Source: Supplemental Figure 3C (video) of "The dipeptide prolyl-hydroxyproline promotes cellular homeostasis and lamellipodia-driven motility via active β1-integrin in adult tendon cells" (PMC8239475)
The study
The authors give cultured adult mouse tendon cells the dipeptide prolyl-4-hydroxyproline (Pro-Hyp) and examine how the cells behave.

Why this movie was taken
It is one of a set of time-lapse films of adult tenocytes, an established line from Achilles tendons of 10-to-12-week-old mice (Scx-flox/ScxGFP background, lacking p53 or p21; which of the two is not clear). Cells were cultured for 4 h without peptide, then with Pro-Hyp for a further 11 h. The printed label reads "Untreated" at the start and "Pro-Hyp 200µg/ml" at the end; no individual legend was available, so the dose is taken from this label. Single panel, greyscale transmitted light, 10× objective, 37 °C and 5% CO2; no fluorescent marker is shown. One image every 10 min for 15 h; the printed clock (hours:minutes) runs from 00:00 to 15:00. Each image is repeated about three times in the file. Scale bar 100 µm.

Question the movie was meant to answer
Do the shape and movement of tenocytes differ before and after Pro-Hyp is added, and if so, how and when?

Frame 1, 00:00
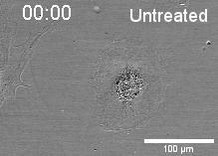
Adult tenocytes are the fibroblasts that build and maintain tendon collagen. In tendon they lie elongated between collagen fibres, but on a flat dish they flatten out and crawl. In migrating fibroblasts generally, actin polymerisation pushes a thin lamellipodium forward, integrin adhesions grip the substrate, and myosin II pulls the rear in; the balance of these sets both shape and speed. Pro-Hyp is a fragment of broken-down collagen, so the experiment asks whether tenocytes change that balance when they meet a product of their own matrix. The first four hours, without peptide, serve as each cell's own baseline.

At the start, the central tenocyte is very widely spread, roughly 110 by 130 µm. Its thick middle, about 45 µm across, is packed with refractile granules, probably vesicles and other organelles crowded around a nucleus that cannot be made out. The surrounding lamella barely gives contrast, except along a curved margin on the side nearest the scale bar. It is probably thin, but a time-averaged background appears to have been removed from the film, so long-lasting structures look weaker than they are. With no single dominant front or tapered tail, the cell looks well adhered and weakly polarised, though one frame cannot show whether it is moving. A neighbour at the left edge is more elongated, with long, branching processes, so shape already varies before treatment.

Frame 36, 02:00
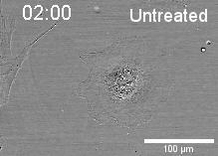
The untreated tenocyte keeps remodelling its edge but barely travels. Its granular centre shifts only about 8 µm toward the neighbour, mostly in the first 40 minutes, then nearly stalls. On that same side the margin forms two pointed corners during the first hour, with an inward-curving edge between them by two hours; the margin nearest the scale bar turns from a smooth arc to a scalloped one. In spread fibroblasts, such shapes arise when adhesions hold the points while actomyosin tension bows the free edge inward, probably the case here. Because no single front takes over, protrusion yields little net movement. The granules look more dispersed, but a focus change could do that.

The neighbour withdraws a short side branch between 00:30 and 01:00 and draws its long process into a thinner, straighter strand. Its tip barely moves, suggesting contraction against a firm anchorage. Reshaping and retraction therefore occur without peptide, so they cannot by themselves mark a Pro-Hyp response.

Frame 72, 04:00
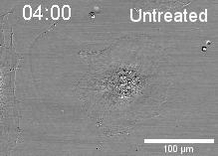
The central tenocyte stays spread and almost stationary to the end of its untreated baseline: its dense granular centre shifts by no more than about 5 µm in two hours. The edge stays active. The corner on the upper side facing the neighbour persists, suggesting a long-lived adhesion, whereas the inward-curved edge below it is clear at 02:20 and hard to trace from 02:40. Thin lamella may have filled that bay, or the edge may simply have lost contrast. Granules now trail mainly toward the neighbour, and this repeated one-sidedness is hard to explain by focus alone. They may be organelles moving along microtubules into that lamella, a mild polarity without migration.

The neighbour changes more. Its long process bows, and from 03:30 to 04:00 the stretch between body and tip withdraws or thins beyond visibility, leaving a pointed corner on the body and a beaded remnant still fixed at the old tip. The faint arc outside it is not part of this retraction, because it was already there in the first frames and is a processing imprint. Lower down, the neighbour's margin moves out by roughly 15 µm, bringing granular cytoplasm into the field by 04:00. Its body is probably spreading as the old process lets go. Untreated tenocytes can therefore move, making the central cell's stillness cell-specific.

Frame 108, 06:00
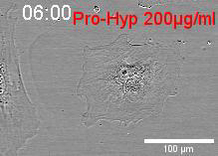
In the first two hours with Pro-Hyp, the central tenocyte remodels its edge more visibly than it moves. Its dense centre jumps about 10 µm as the label changes, but attached debris jumps with it, so the dish probably shifted; afterwards it wanders only a few micrometres. The sharper margins and the fine lamellar streaks, probably actin bundles, also appear after focus is lost at 04:10 and regained, so this is not evidence of a response; a companion cell left untreated shows the same focus jump. While defocused, the centre resolves into two or three dark bodies, probably nucleoli, and a pair can be glimpsed again up to 05:00.

The clearest event comes later. The pointed lobe nearest the scale bar extends by about 8 µm until 05:30, then withdraws roughly 20–25 µm by 06:00, leaving a scalloped edge between anchored corners. Meanwhile the margin away from the neighbour creeps out slightly. Myosin-driven tension is probably pulling lamella back where adhesions release, without yet shifting the body.

The neighbour's lamella advances about 15 µm between 04:20 and 05:00, then stalls. It was already moving untreated, so neither cell yet shows a clear peptide effect.

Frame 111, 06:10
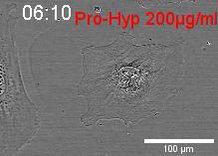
The tenocyte is still holding its body in place while its edge works in opposite directions. On the side away from the neighbour, the faint margin moves out about 6 µm in ten minutes, continuing its earlier creep, and its upper corner draws out a little. This is a plausible rate for actin-driven lamellipodial extension. On the side nearest the scale bar, the edge bows into a slightly deeper, smoother arch between two points that stay put, as expected if adhesions hold the points while myosin tension draws in the lamella between them. The granular centre shifts by only a couple of micrometres, so pushing and pulling still do not add up to travel.

A rounded bright rim now outlines the upper part of the centre, possibly the nuclear boundary, but the whole image changed contrast, so refocusing may have revealed it. The neighbour's front has not measurably advanced. One interval of edge activity, also seen untreated, cannot be credited to Pro-Hyp.

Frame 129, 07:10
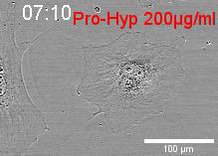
The tenocyte has now released one of the corners that was holding its edge, while extending lamella right beside it. The shallow arch near the scale bar lasts until about 06:20, then loses its smooth curve as the middle lobe pushes out roughly 10 µm. From 06:40 the corner nearest the neighbour narrows. By 06:50 its lamella has pulled in, and by 07:10 a forked strand remains, stretching back toward the old anchorage about 25–30 µm away. It is probably a retraction fibre: actomyosin tension outlasted most adhesions there, but some membrane is still tethered.

The granular centre shifts only a few micrometres, so this is still local remodelling. The paired dark spots, probably nucleoli, are clear again within its upper part from about 06:20, supporting the idea that the bright rim bounds the nucleus.

The neighbour's lower front advances about 10 µm into a point, while higher up its edge bows inward beside a branching strand. Both cells are reshaping, but similar activity before treatment leaves a Pro-Hyp effect unproven.

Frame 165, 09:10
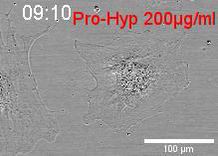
The central tenocyte is now swapping its anchorages on the side facing the neighbour, with little travel after five hours of Pro-Hyp. By 07:30 lamella has filled in around the forked strand, and by 08:30 it forms a new corner close to the strand's old tip. This supports the retraction-fibre reading: the remaining tether probably guided re-spreading, so the loss of that corner was temporary. Between 08:10 and 08:30 the middle corner gives way instead. The edge pulls in about 20 µm, then deepens more slowly into a concave bay, while the upper corner reaches out about 13 µm. Adhesion turnover under myosin tension probably explains this exchange.

The opposite margin extends several micrometres, yet the granular centre moves only 3–4 µm overall, so polarity remains incomplete. The nuclear outline is lost at 09:10, probably through focus.

The neighbour advances more coherently, its curved edge by about 10 µm and its lower front by about 15 µm. The central cell's remodelling now exceeds its own baseline, but timing alone cannot assign this to Pro-Hyp.

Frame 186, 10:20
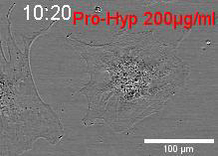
The central tenocyte keeps its anchored outline while re-spreading on the side facing the neighbour, and still does not travel. The concave bay holds until about 09:30. By 10:10 its edge has moved out, roughly 8 µm at the deepest point, and by 10:20 a thin strand points to the spot where the middle corner probably once attached. Lost ground is again being re-explored, perhaps along a leftover tether. The upper corner reaches out another 10–13 µm, mostly between 09:30 and 09:50, while the margin behind it bows inward, probably tension pulling against a new adhesion. The two lower corners barely move.

Paired dark spots reappear in the centre at 09:30–09:40, so the earlier loss was focus and the nucleus is essentially stationary. The far margin becomes too faint to judge.

The neighbour withdraws a side spike and smooths its lower front, which gains about 5–8 µm, but its upper arc has stalled. Continued edge turnover without travel gives no clear sign of a migratory response to Pro-Hyp in the central cell.

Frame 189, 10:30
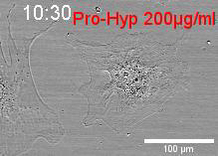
The central tenocyte continues to rebuild the side facing the neighbour without moving its body. Where a thin strand pointed outward ten minutes ago, a small, continuous corner now juts about 15 µm beyond the adjoining edge. Actin-driven lamella has probably spread along the base of that tether, supporting its suggested role as a guide, although its outer part may also have retracted or faded from view. The upper corner holds its tip, but a second faint margin now runs below it, so lamella may be broadening there too. The two lower corners stay in place.

Two dark spots, probably nucleoli, remain in the centre with no clear displacement, so the nucleus is not following these protrusions. The curved rim beside the granules and the concave upper margin away from the neighbour appear as overall contrast changes, so refocusing may simply have revealed them.

The neighbour's broad arc is unchanged and its lower tip looks slightly rounder. Neither cell shows a new migratory response.

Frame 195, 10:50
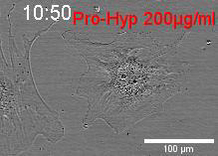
The central tenocyte is now pushing two corners toward its neighbour at once while its lower corners hold. The middle corner advances about 10 µm in two similar steps, and the edge above it moves outward, so the new lamella has kept growing. This favours actin-driven spreading over a fading tether. The upper corner also gains about 8–9 µm, its tip changing from a point to a blunter, hooked end, probably as membrane spreads around a newer adhesion.

The two probable nucleoli drift about 3–6 µm in small steps, partly toward these protrusions, while nearby debris barely moves. The nucleus may be starting to follow or turn, but the shift is no larger than its earlier wandering. The curved rim sharpens and then disappears, while debris reverses contrast, so focus prevents reading this, or the clearer lines in the far lamella, as structural change.

The neighbour's broad arc and lower front hold position. The central cell is more one-sided than before, but this is not yet migration or a demonstrable Pro-Hyp effect.

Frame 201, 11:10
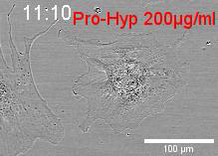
The central tenocyte is now spreading from its lower corners too, while its nucleus begins to move toward the neighbour. The lower corner nearer the neighbour reaches out about 8 µm in two steps and ends blunter. The other lower corner stays pointed until 11:00, then broadens along the side facing the scale bar, where its margin bulges out several micrometres. Actin-driven lamella is probably spreading past adhesions that had held these points for hours.

The middle corner stops lengthening, but the edge above it fills out, blunting the tip. The upper corner gains only about 5 µm. Fine straight lines joining the middle corner to the granular centre may be tension-bearing actin bundles, though contrast has changed.

The granular centre drifts a few micrometres toward the neighbour and the lower corners. Within it the probable nucleolus nearer the neighbour shifts about 10 µm that way and the other about 3 µm, so the nucleus is probably turning or deforming as it starts to travel. The neighbour's arc still holds. Protrusion still points in several directions, so the cell is not yet clearly polarised, and there is no clear Pro-Hyp effect.

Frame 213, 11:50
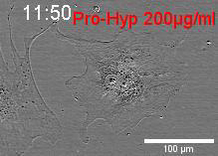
The central tenocyte's body is now following its protrusions toward the neighbour. The two dark spots, probably nucleoli, move about 9 and 13 µm, in steps of up to about 4 µm, while attached debris barely shifts. With the drift that began around 10:50, they have covered roughly 16–18 µm in an hour. Such steady displacement exceeds the earlier wandering, so the nucleus is probably being carried forward by actomyosin and cytoskeletal links.

Ahead of it, the middle corner extends about 10 µm, its blunt end becoming a point by 11:30, with a smooth concave edge left above it. The upper corner reaches within several micrometres of the neighbour's branched process by 11:40; contact is possible but not resolved. The lower corner nearer the neighbour also lengthens by about 10 µm. Granules still trail on the far side, where the margin is too faint to establish rear release.

The neighbour's arc holds. The central cell's translocation is new, but begins almost seven hours after Pro-Hyp and near another cell, so its cause remains open.

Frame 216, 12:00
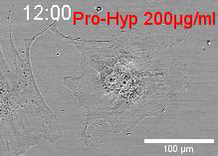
The central tenocyte is probably making contact with its neighbour while its body pauses. Its upper corner now meets or overlaps the neighbour's branched process, close to the spot it had approached by 11:40, although transmitted light cannot distinguish a junction from one membrane lying over another. Behind it, the concave margin flattens, as expected if the new attachment bears tension.

The middle corner barely lengthens but broadens from a point into a blunt, squared end as lamella fills in about 8 µm along its upper side, probably by actin-driven spreading. The two probable nucleoli shift only 1–2 µm, so the translocation I described has at least paused and may come in bouts.

On the far side, a particle on the lower margin sits about 9 µm farther inward and the edge there cuts the corner, while nearby debris stays put. This may be local rear release, but refocusing makes one interval insufficient. The neighbour's arc holds. Cell contact remains an alternative to Pro-Hyp as the cue.

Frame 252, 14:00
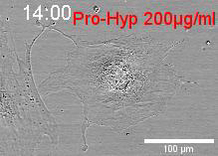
The central tenocyte is polarising toward its neighbour: a front grows while the rear lets go, yet the nucleus-bearing centre lags behind. The middle corner advances about 35–40 µm in uneven steps and by 13:40 reaches the neighbour's arc. There it stops and fans out, touching or overlapping that stationary margin, a pattern that fits actin-driven protrusion slowed at a cell boundary.

On the far side, the margin becomes indented from about 12:40, drawing in some 25–30 µm by 13:20 and leaving straight strands pointing outward, probably retraction fibres. This strengthens the earlier hint of rear release. The upper contact persists but narrows to a taut strand about 50 µm long, and the lower corner nearer the neighbour thins to a knob-tipped stalk; adhesions there probably outlast the retreating lamella. Parallel streaks through the lamella may be contractile actin bundles.

The granular centre gains only about 4 µm toward the neighbour but moves some 10 µm toward the upper side. Between 12:00 and 13:00 the nucleolus nearer the neighbour rises by about 10 µm while the other stays within a few micrometres, so the nucleus probably turns, by roughly 25°, before the spots fade. The concave notch in the neighbour's lower front, meanwhile, narrows and deepens. This remodelling far exceeds the untreated baseline, but cell contact and Pro-Hyp remain inseparable as causes.

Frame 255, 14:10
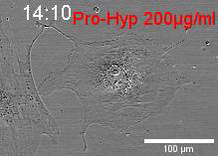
The central tenocyte holds its stretched, polarised shape, with its front still against the neighbour and no measurable gain there. The middle corner's tip stays at the neighbour's arc, consistent with protrusion stalled at a cell boundary, and the taut upper strand keeps both its ends. On the far side, a smooth inward-curving edge now links the lower rear corner to the outward-pointing strand. This suggests lamella under myosin tension between surviving adhesions, rather than a fully detached rear. Overall contrast changed in this interval, so refocusing may have revealed this edge and the ragged margin above the middle corner.

The stalk below the middle corner loses its terminal knob, while a small swelling appears higher up. Membrane may be draining back along a retraction fibre, but one interval cannot show that. A ring about 12–14 µm wide, with a dark core, appears in the granular centre; it could be part of the nucleus or a vacuole. The body has not clearly moved, so nothing new points to Pro-Hyp.

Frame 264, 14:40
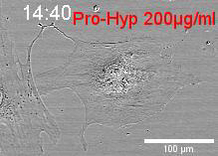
The central tenocyte is now broadening its front along its neighbour rather than pushing farther forward. The upper edge of the middle corner changes from ragged to nearly straight, and its meeting point with the neighbour's arc climbs about 15–20 µm, fastest before 14:20, so the apparent contact is now roughly 30 µm long. Lamella has probably spread sideways once that boundary blocked its advance, though overlap and a true junction still look alike.

The rear loosens further. The outward strand lies at full length at 14:20, is a stub by 14:30, and by 14:40 only a beaded trail is clear, as if a retraction fibre recoiled and left membrane behind; lost focus could exaggerate this. The lower rear corner withdraws about 6 µm, leaving attached debris in place. The stalk's bead is back at its tip at 14:20, which weakens my suggestion of membrane draining inward.

The granular centre barely moves and its ring disappears, so that structure stays unidentified. Front and rear turnover continues, without body translocation or an identifiable Pro-Hyp effect.

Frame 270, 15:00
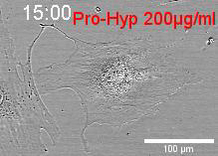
The central tenocyte ends the film stretched against its neighbour, taking up slack at the rear while its front spreads along the contact. The free rear margin, bulging between two corners at 14:40, draws in by up to about 10 µm and is nearly straight by 15:00, and the lower rear corner gives up a few micrometres. Myosin tension on the remaining adhesions would explain this, though changing focus limits precision. The middle corner's upper margin climbs another few micrometres, mainly after 14:50, and the upper strand keeps its grip. A ringed structure reappears in the granular centre at 14:50, then vanishes, so its visibility depends on focus; the body itself stays put.

The neighbour's lower notch deepens slightly, probably through continuing retraction.

Overall, this tenocyte remodelled its edge before Pro-Hyp but polarised and moved modestly only hours afterwards. That timing permits a delayed response. A companion cell left untreated for 15 hours stayed compact and nearly in place, which argues against time and handling alone, but it is one smaller cell that met no neighbour, so cell contact and cell-to-cell variation remain open explanations.

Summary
Tenocytes crawl by pushing out actin-driven lamella, gripping the substrate and contracting the rear; net movement requires one front to dominate. None of these molecules is labelled, so mechanisms are inferred from shape. The central cell begins very widely spread and weakly polarised (00:00). Untreated, it remodels its edge but barely travels, while its neighbour loses a long process and spreads farther into view by 04:00. For almost seven hours after Pro-Hyp, the central cell mainly exchanges anchorages: lamella retracts into scalloped bays (06:00–06:10), a corner pulls back to a strand by 07:10, then lamella refills it by 08:30. From 10:30 its protrusions grow toward the neighbour. The probable nucleoli shift about 16–18 µm that way from 10:50 to 11:50, then pause. Apparent contact forms at an upper corner by 12:00 and at the middle corner by 13:40. The rear probably releases from about 12:40. By 15:00 the cell is stretched against its neighbour, its centre roughly 15–20 µm nearer than at 06:10.

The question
Partly. Shape and movement do differ. The untreated central cell is broad and nearly stationary through 04:00; under Pro-Hyp it becomes scalloped and multi-cornered (06:10), remains centred there at 10:30, shifts toward its neighbour by 12:00 and is polarised by 15:00. There is no clear, immediate change at addition: the sharper outline then coincides with refocusing and a shift of the dish, and a companion film of an untreated cell has the same focus jump. The movement begins almost seven hours later and is modest. The neighbour was already moving untreated. That companion cell, untreated for 15 hours, stayed compact, its nucleus shifting only about 3 µm net from 05:00 to 15:00. Another cell at 200 µg/ml became spindle-shaped and moved about 22 µm over the same hours; one at 500 µg/ml moved about 17 µm but stayed broad, having already moved 13 µm in its own untreated baseline. The set is therefore compatible with a slow response, but single cells cannot show that Pro-Hyp caused it; proximity to the neighbour and cell-to-cell variation remain alternatives. Any serum may also carry Pro-Hyp into the baseline, since it has been found in fetal bovine serum (PMC6982277). Many tracks of treated and untreated cells are needed.

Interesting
1. The central cell rebuilds lost corners where strands remain (07:10–08:30; 10:20–10:50). Retraction fibres may preserve adhesion sites as a short-term memory of shape. Moderate confidence in the pattern, low in the mechanism. Test: image membrane and paxillin reporters, then laser-cut strands before re-spreading.

2. Protrusions favour the neighbour before contact; the middle corner then stops at its arc and spreads along it (13:40–15:00). The neighbour may supply a chemical or mechanical cue, followed by a stable contact. Moderate confidence in the pattern, low in a cue or junction. Test: compare isolated and paired cells with and without Pro-Hyp, and stain for N-cadherin or cadherin-11.

3. The nucleus moves in a bout (10:50–11:50), then probably turns by about 25° (12:00–13:00) and gains little ground while the middle corner advances about 35–40 µm (12:00–13:40). Front protrusion and nuclear transport may be loosely coupled. Moderate confidence, because focus hides the nucleoli later. Test: track a nuclear label while inhibiting myosin II or LINC links.

